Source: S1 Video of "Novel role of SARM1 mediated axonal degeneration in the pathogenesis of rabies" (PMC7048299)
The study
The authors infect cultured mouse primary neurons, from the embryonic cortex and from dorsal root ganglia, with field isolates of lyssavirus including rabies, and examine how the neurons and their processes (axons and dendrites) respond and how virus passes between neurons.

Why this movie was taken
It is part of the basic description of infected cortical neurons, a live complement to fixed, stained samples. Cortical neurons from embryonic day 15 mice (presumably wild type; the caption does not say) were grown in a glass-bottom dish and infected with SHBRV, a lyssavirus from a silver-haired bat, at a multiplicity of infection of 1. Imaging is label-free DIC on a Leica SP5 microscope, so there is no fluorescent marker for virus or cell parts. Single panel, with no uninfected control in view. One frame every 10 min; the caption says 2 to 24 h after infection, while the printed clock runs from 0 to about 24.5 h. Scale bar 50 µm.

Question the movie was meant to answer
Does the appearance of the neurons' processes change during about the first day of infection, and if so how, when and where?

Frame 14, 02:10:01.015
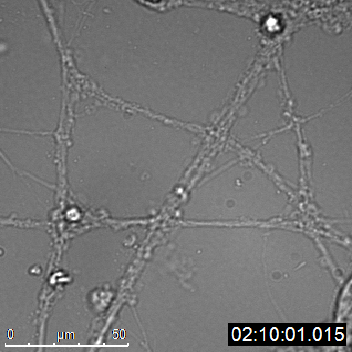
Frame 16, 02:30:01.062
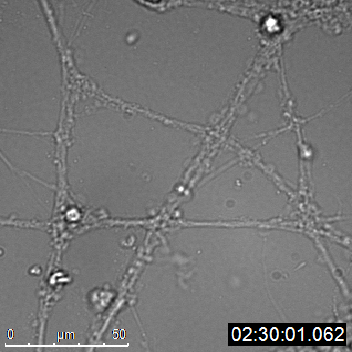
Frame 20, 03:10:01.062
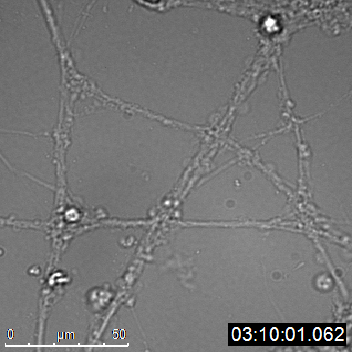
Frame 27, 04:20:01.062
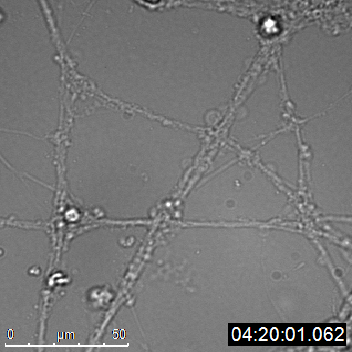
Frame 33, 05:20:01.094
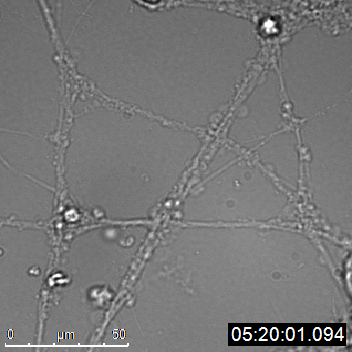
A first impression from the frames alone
A pale sphere grows at the base of a lone process that had faded near the bundle. Seen: by about frames 13-20 the lone process running down from the fascicle has a tiny bulb at its base, and its nearer half fades first. A small bulb is still faintly visible there around frames 30-38. From about frames 64-72 a pale, thin-walled sphere about 6 µm across occupies the same spot, and it is still there at the end. The notes treat the sphere and the fading process separately. Known: cut or retracting axons form end bulbs where membrane and cargo arrive but cannot move on. Inference: the sphere may be a retraction bulb or a swollen neurite base rather than a random bleb, linking process loss to sphere formation. Focus drift weakens the evidence for loss, because part of the process can be traced again at the end.

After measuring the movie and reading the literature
Nerve-fibre bubble real, link to process loss unproven
In one movie of infected nerve cells, a clear bubble slowly swells to about 6-7 micrometres on a nerve bundle where a thin branch once joined, but the branch's fading follows the picture going out of focus, and three of the four such bubbles picked out sit where no branch is visible.

First, what cannot be shown. The claim needs the process to break before the sphere grows, and the movie cannot test that: the thin process becomes undetectable as focus drifts. There is no mock movie and too few spheres for a chance test.

The sphere itself is real, one event in one movie. It sits under the horizontal fascicle where a lone process joined. Its rims move outward between frames 62 and 145. Comparing frames with matched debris contrast, its lower rim moves from 240 to 243 and its left rim from 266 to 260, so refocusing alone does not explain the growth. It ends about 6-7 um wide by eye.

The early bulb is also real, but its continuity with the sphere is not. A cap and bead are visible in frames 8-40. In frames 39-47 the right half of this fascicle rearranges, with frame-to-frame correlation falling from 0.95 to as low as 0.58. Cap and bead disappear, and a small new ring appears near the same place and grows into the sphere.

The fading follows focus. A stationary debris rod fades and inverts; the near half tracks it (r = 0.96), as do the far half and three other lone processes. At matched focus the near half is at background early and late, so its non-return says nothing. That it fades before the far half is suggested by eye, but with the clock masked both reach background at about the same time.

Three of four picked pale spheres lie on fascicles with no visible neurite base; growth was measured in one of those three and judged by eye in two. Of five bases inspected, only this one carries a thin-walled sphere. The lower base has a bulb with a continuous process. Against my reading, the right oblique base leaves a stub and the left horizontal base gains a bead as its process fades, and the sphere does sit at the old insertion.

The plain reading is a focal swelling on degenerating neurites. The source paper says this movie shows axonal swellings, disintegration and loss, and its stains show swellings absent from mock; none of its other figures shows this site or order. The nearest study opened describes injury spheroids that grow and rupture. What is left as new is one sphere at one insertion. Membrane origin, infection as cause and mechanism are inference. Sparse membrane labelling with z-stacks and a mock control would decide it.

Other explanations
1) Retraction bulb or swollen stump after detachment, about 0.15. For: same site; stub at the right oblique base and bead at the left horizontal base (2 of 5 bases), both also during defocus. Against: basal bulb with continuous process at the lower base; spheres without bases; early bulb interrupted; no demonstrable break.
2) Pure focus artefact revealing a static sphere, about 0.05. Against: rims enlarge at matched focus. For: the start of the sphere coincides with the focus change, and its early rim is faint.
3) Debris or a shed vesicle stuck to the fascicle, about 0.05. Against: it grows in place from a small ring.
A tug during the frames 39-47 rearrangement that broke the process belongs with rival 1; it is inference.

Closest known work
Nearest: PMC7508847 (opened, passages): injured sympathetic axons grow calcium-rich spheroids that later rupture before catastrophic degeneration. Same: slow-growing axonal sphere in a degenerating culture. Differs: injury, labelled, about an hour, not at branch bases. PMC8612704 (opened, passages): axon thins, small swellings appear, enlarge, axon fragments, in injured DRG neurons. PMC7048299 (source, opened): same movie, swelling and loss in general. PMC8534012 and PMC9856751: abstracts only (cortical axon swellings; mechanical tearing of fly dendrites). Left as new: only that one sphere sits at one neurite insertion, an anecdote.

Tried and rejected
Circle fit (locked on the fascicle). Far-half values in a check (contaminated by the clock box), redone with the clock masked. Lower process in a check (short segment beside the mask, gives 0 at frames 32-37; unreliable, r = 0.6, not used); a check shows it fading 7.3 to 1.1 and back to 2.5, but that segment overlaps the clock, so it is also not counted. The thicker diagonal process stays visible (7-11, r = 0.44), so defocus hides thin processes and not all. The null scan is noisy: it finds the process at frames 2-7 (6.6; null 95th percentile 4.4, max 5.6) but at 14-19 the null maximum already exceeds it (5.2 against 4.2). Rim profile failed on the third sphere and is weak on B. My first argument, that non-return of the near half counts for real loss, was withdrawn after the focus-matched test. Frame 149 is black and frame 1 offset; excluded.

